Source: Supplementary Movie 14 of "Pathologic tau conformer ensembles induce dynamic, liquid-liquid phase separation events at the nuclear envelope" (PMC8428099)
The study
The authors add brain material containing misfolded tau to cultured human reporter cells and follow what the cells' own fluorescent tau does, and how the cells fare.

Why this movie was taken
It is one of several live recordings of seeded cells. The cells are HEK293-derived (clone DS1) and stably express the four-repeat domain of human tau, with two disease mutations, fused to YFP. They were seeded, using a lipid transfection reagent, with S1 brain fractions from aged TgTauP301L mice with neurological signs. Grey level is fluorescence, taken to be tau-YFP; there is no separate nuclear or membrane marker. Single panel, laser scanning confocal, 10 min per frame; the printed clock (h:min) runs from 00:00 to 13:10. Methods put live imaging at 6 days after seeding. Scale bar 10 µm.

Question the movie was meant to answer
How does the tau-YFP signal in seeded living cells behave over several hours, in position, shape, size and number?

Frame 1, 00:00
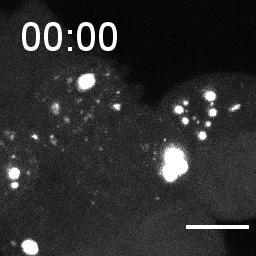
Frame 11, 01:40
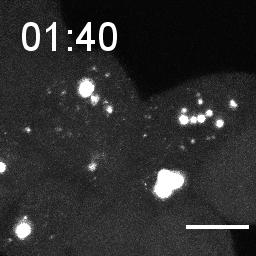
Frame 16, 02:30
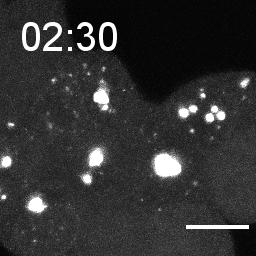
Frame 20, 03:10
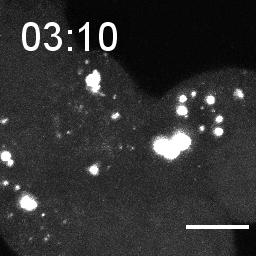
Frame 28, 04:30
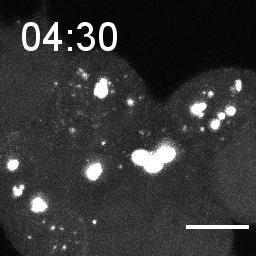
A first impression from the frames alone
The round tau bodies gain more size than pairwise fusion can supply. The frames show five main round bodies of about 1.1-1.7 µm at the start and four of about 2.1-2.7 µm at the end. If they are roughly spherical, volume goes with the cube of diameter, so total apparent volume rises several-fold. Fusion alone conserves volume: two 1.4 µm bodies make about 1.8 µm, yet the fused body measured about 2.3 µm at 05:00. I infer that these bodies also grow, by recruiting soluble tau-YFP or absorbing small deposits, including the smallest ones seen early. Ripening, in which large bodies gain from small ones, is also possible. Saturation, rising brightness and focus can inflate diameters, and late bodies may not all descend from the early five.

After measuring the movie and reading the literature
Tau droplets may swell beyond what mergers supply
Round tau bodies look larger after 13 hours, but the picture also brightens and the one merger measured roughly balances; in one nucleus of a sister movie, a large body grew while its neighbours were not visibly used up.

Seeded cells in this paper carry round, bright tau-YFP bodies that touch and merge. The first reader proposed that they gain more volume than merging can provide. Merging conserves volume, so a rising total would mean that tau is added from elsewhere.

The decisive tests, unsaturated z-stacks and photobleaching, cannot be run on these files, and the brightness test I could run weakens the claim.

In the one cell measured, five main bodies stay separate for over four hours; one pair then fuses between frames 28 and 31. A fit allowing for clipped brightness gives total apparent volume 4.2 rising to 6.3 µm³ before that fusion and about 9 at the end, unevenly. The reader's figures were too strong. One late "round" body is an irregular deposit present as a speck in frame 1. The fused body was compared with starting sizes: just before contact the pair measured 1.65 and 1.19 µm, predicting 1.83 µm; the product was 1.96 µm. In this single measured merger, fusion supplies most of the volume. Later mergers were not budgeted.

Diffuse signal rises in every region sampled, by roughly 10% to 60%, while the cell-free area stays flat. The bodies are saturated, so brightening pushes their edges outward; simulated unchanged droplets gain 1.1-1.7x apparent volume. Correcting to local brightness abolishes almost all growth before fusion; correcting to the least affected region leaves about two-thirds. The main movie cannot decide.

Movie 11 favours some real growth, in one nucleus. With nearly steady diffuse signal, a large body gained 1.6-1.9x in volume between frames 16-22 and 44-49, more than all fitted satellites held. Satellites touch it and remain in the frames viewed. Against this, two of three tracked satellites also grew, one seems briefly joined to it, whole-frame area is almost flat, and focus change or out-of-plane merging remain possible. The source of the gain is untested.

The paper plots much of this: Supplementary Figure 2c gives number and total area in this field, Figure 2e four growing droplets in a field matching Movie 11. It credits fusion, while its Figure 3 scheme includes condensation of dispersed tau and recruitment. Growth by accrual of cellular tau was already filmed in similar cells (PMC9934293).

I conclude that the enlargement is real as an appearance and its excess over fusion is unproven here. What is left as new is a volume accounting, and one nucleus whose largest droplet outgrew its neighbours.

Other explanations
The rivals overlap, so their probabilities do not sum to one.
1. Inflation alone (brightening, saturation, focus) beyond fusion in the main movie: about 40%. For: local correction abolishes pre-fusion growth; simulation gives 1.1-1.7x. Against: the least affected region brightened only 7-16%, leaving two-thirds of the rise.
2. Fusion alone in the main movie: about 15%. For: the 1 measured merger accounts for about 80-85% of the product. Against: fusion cannot raise total volume, if the rise is real.
3. Ripening at the expense of visible small droplets: about 10%. Against: 0 of 3 tracked Movie 11 satellites shrank clearly. Loss of sub-resolution puncta untested.
4. Fusion with bodies outside the focal plane: about 20% as a contributor. Untestable here.
5. Rising tau-YFP expression feeding the bodies: possible. Diffuse signal rises in all regions sampled; gain, focus and expression cannot be told apart.

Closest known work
PMC8428099 (source; opened, passages plus Figures 2 and S2): nearest. Same droplets, same field, area increase plotted; credits fusion and proposes recruitment. Left over: the volume accounting and the finding that brightness undermines it.
PMC9934293 (opened, passages): HEK293 tau biosensor cells filmed after seeding; growth rate assessed by total localized tau. Same: aggregates grow by accruing cellular tau-YFP. Differs: cytoplasmic aggregates at speckle-like sites, no fusion budget.
PMC12934672 (preprint; opened, passages): nuclear tau aggregates filmed in biosensor cells after cytoplasmic ones. No droplet volume budget in the passages read.
PMC11788481 (not opened, title and abstract opening only): simulated multidroplet states that resist coalescence.

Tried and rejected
Automatic tracking mixed bodies as the nucleus turned; frames were then seeded by hand. Fits with assumed peak 1000 gave implausibly small bodies, wider edges and near-zero small droplets. Fit cost barely differs between peaks 220, 300 and 450, so volume is not fixed by the data. Edge width did not discriminate brightness from size. The Movie 11 automatic track failed near frames 56-61, and its threshold-200 values are erratic later, so slopes use hand seeds to frame 49 only. The reader's fusion arithmetic was rejected: wrong precursor sizes. Measurements against growth: whole-frame area nearly flat in Movie 11, non-steady totals in the main movie (9.5 to 8.6, 11.2 to 8.9), loss of pre-fusion growth after local correction, satellite growth in Movie 11.

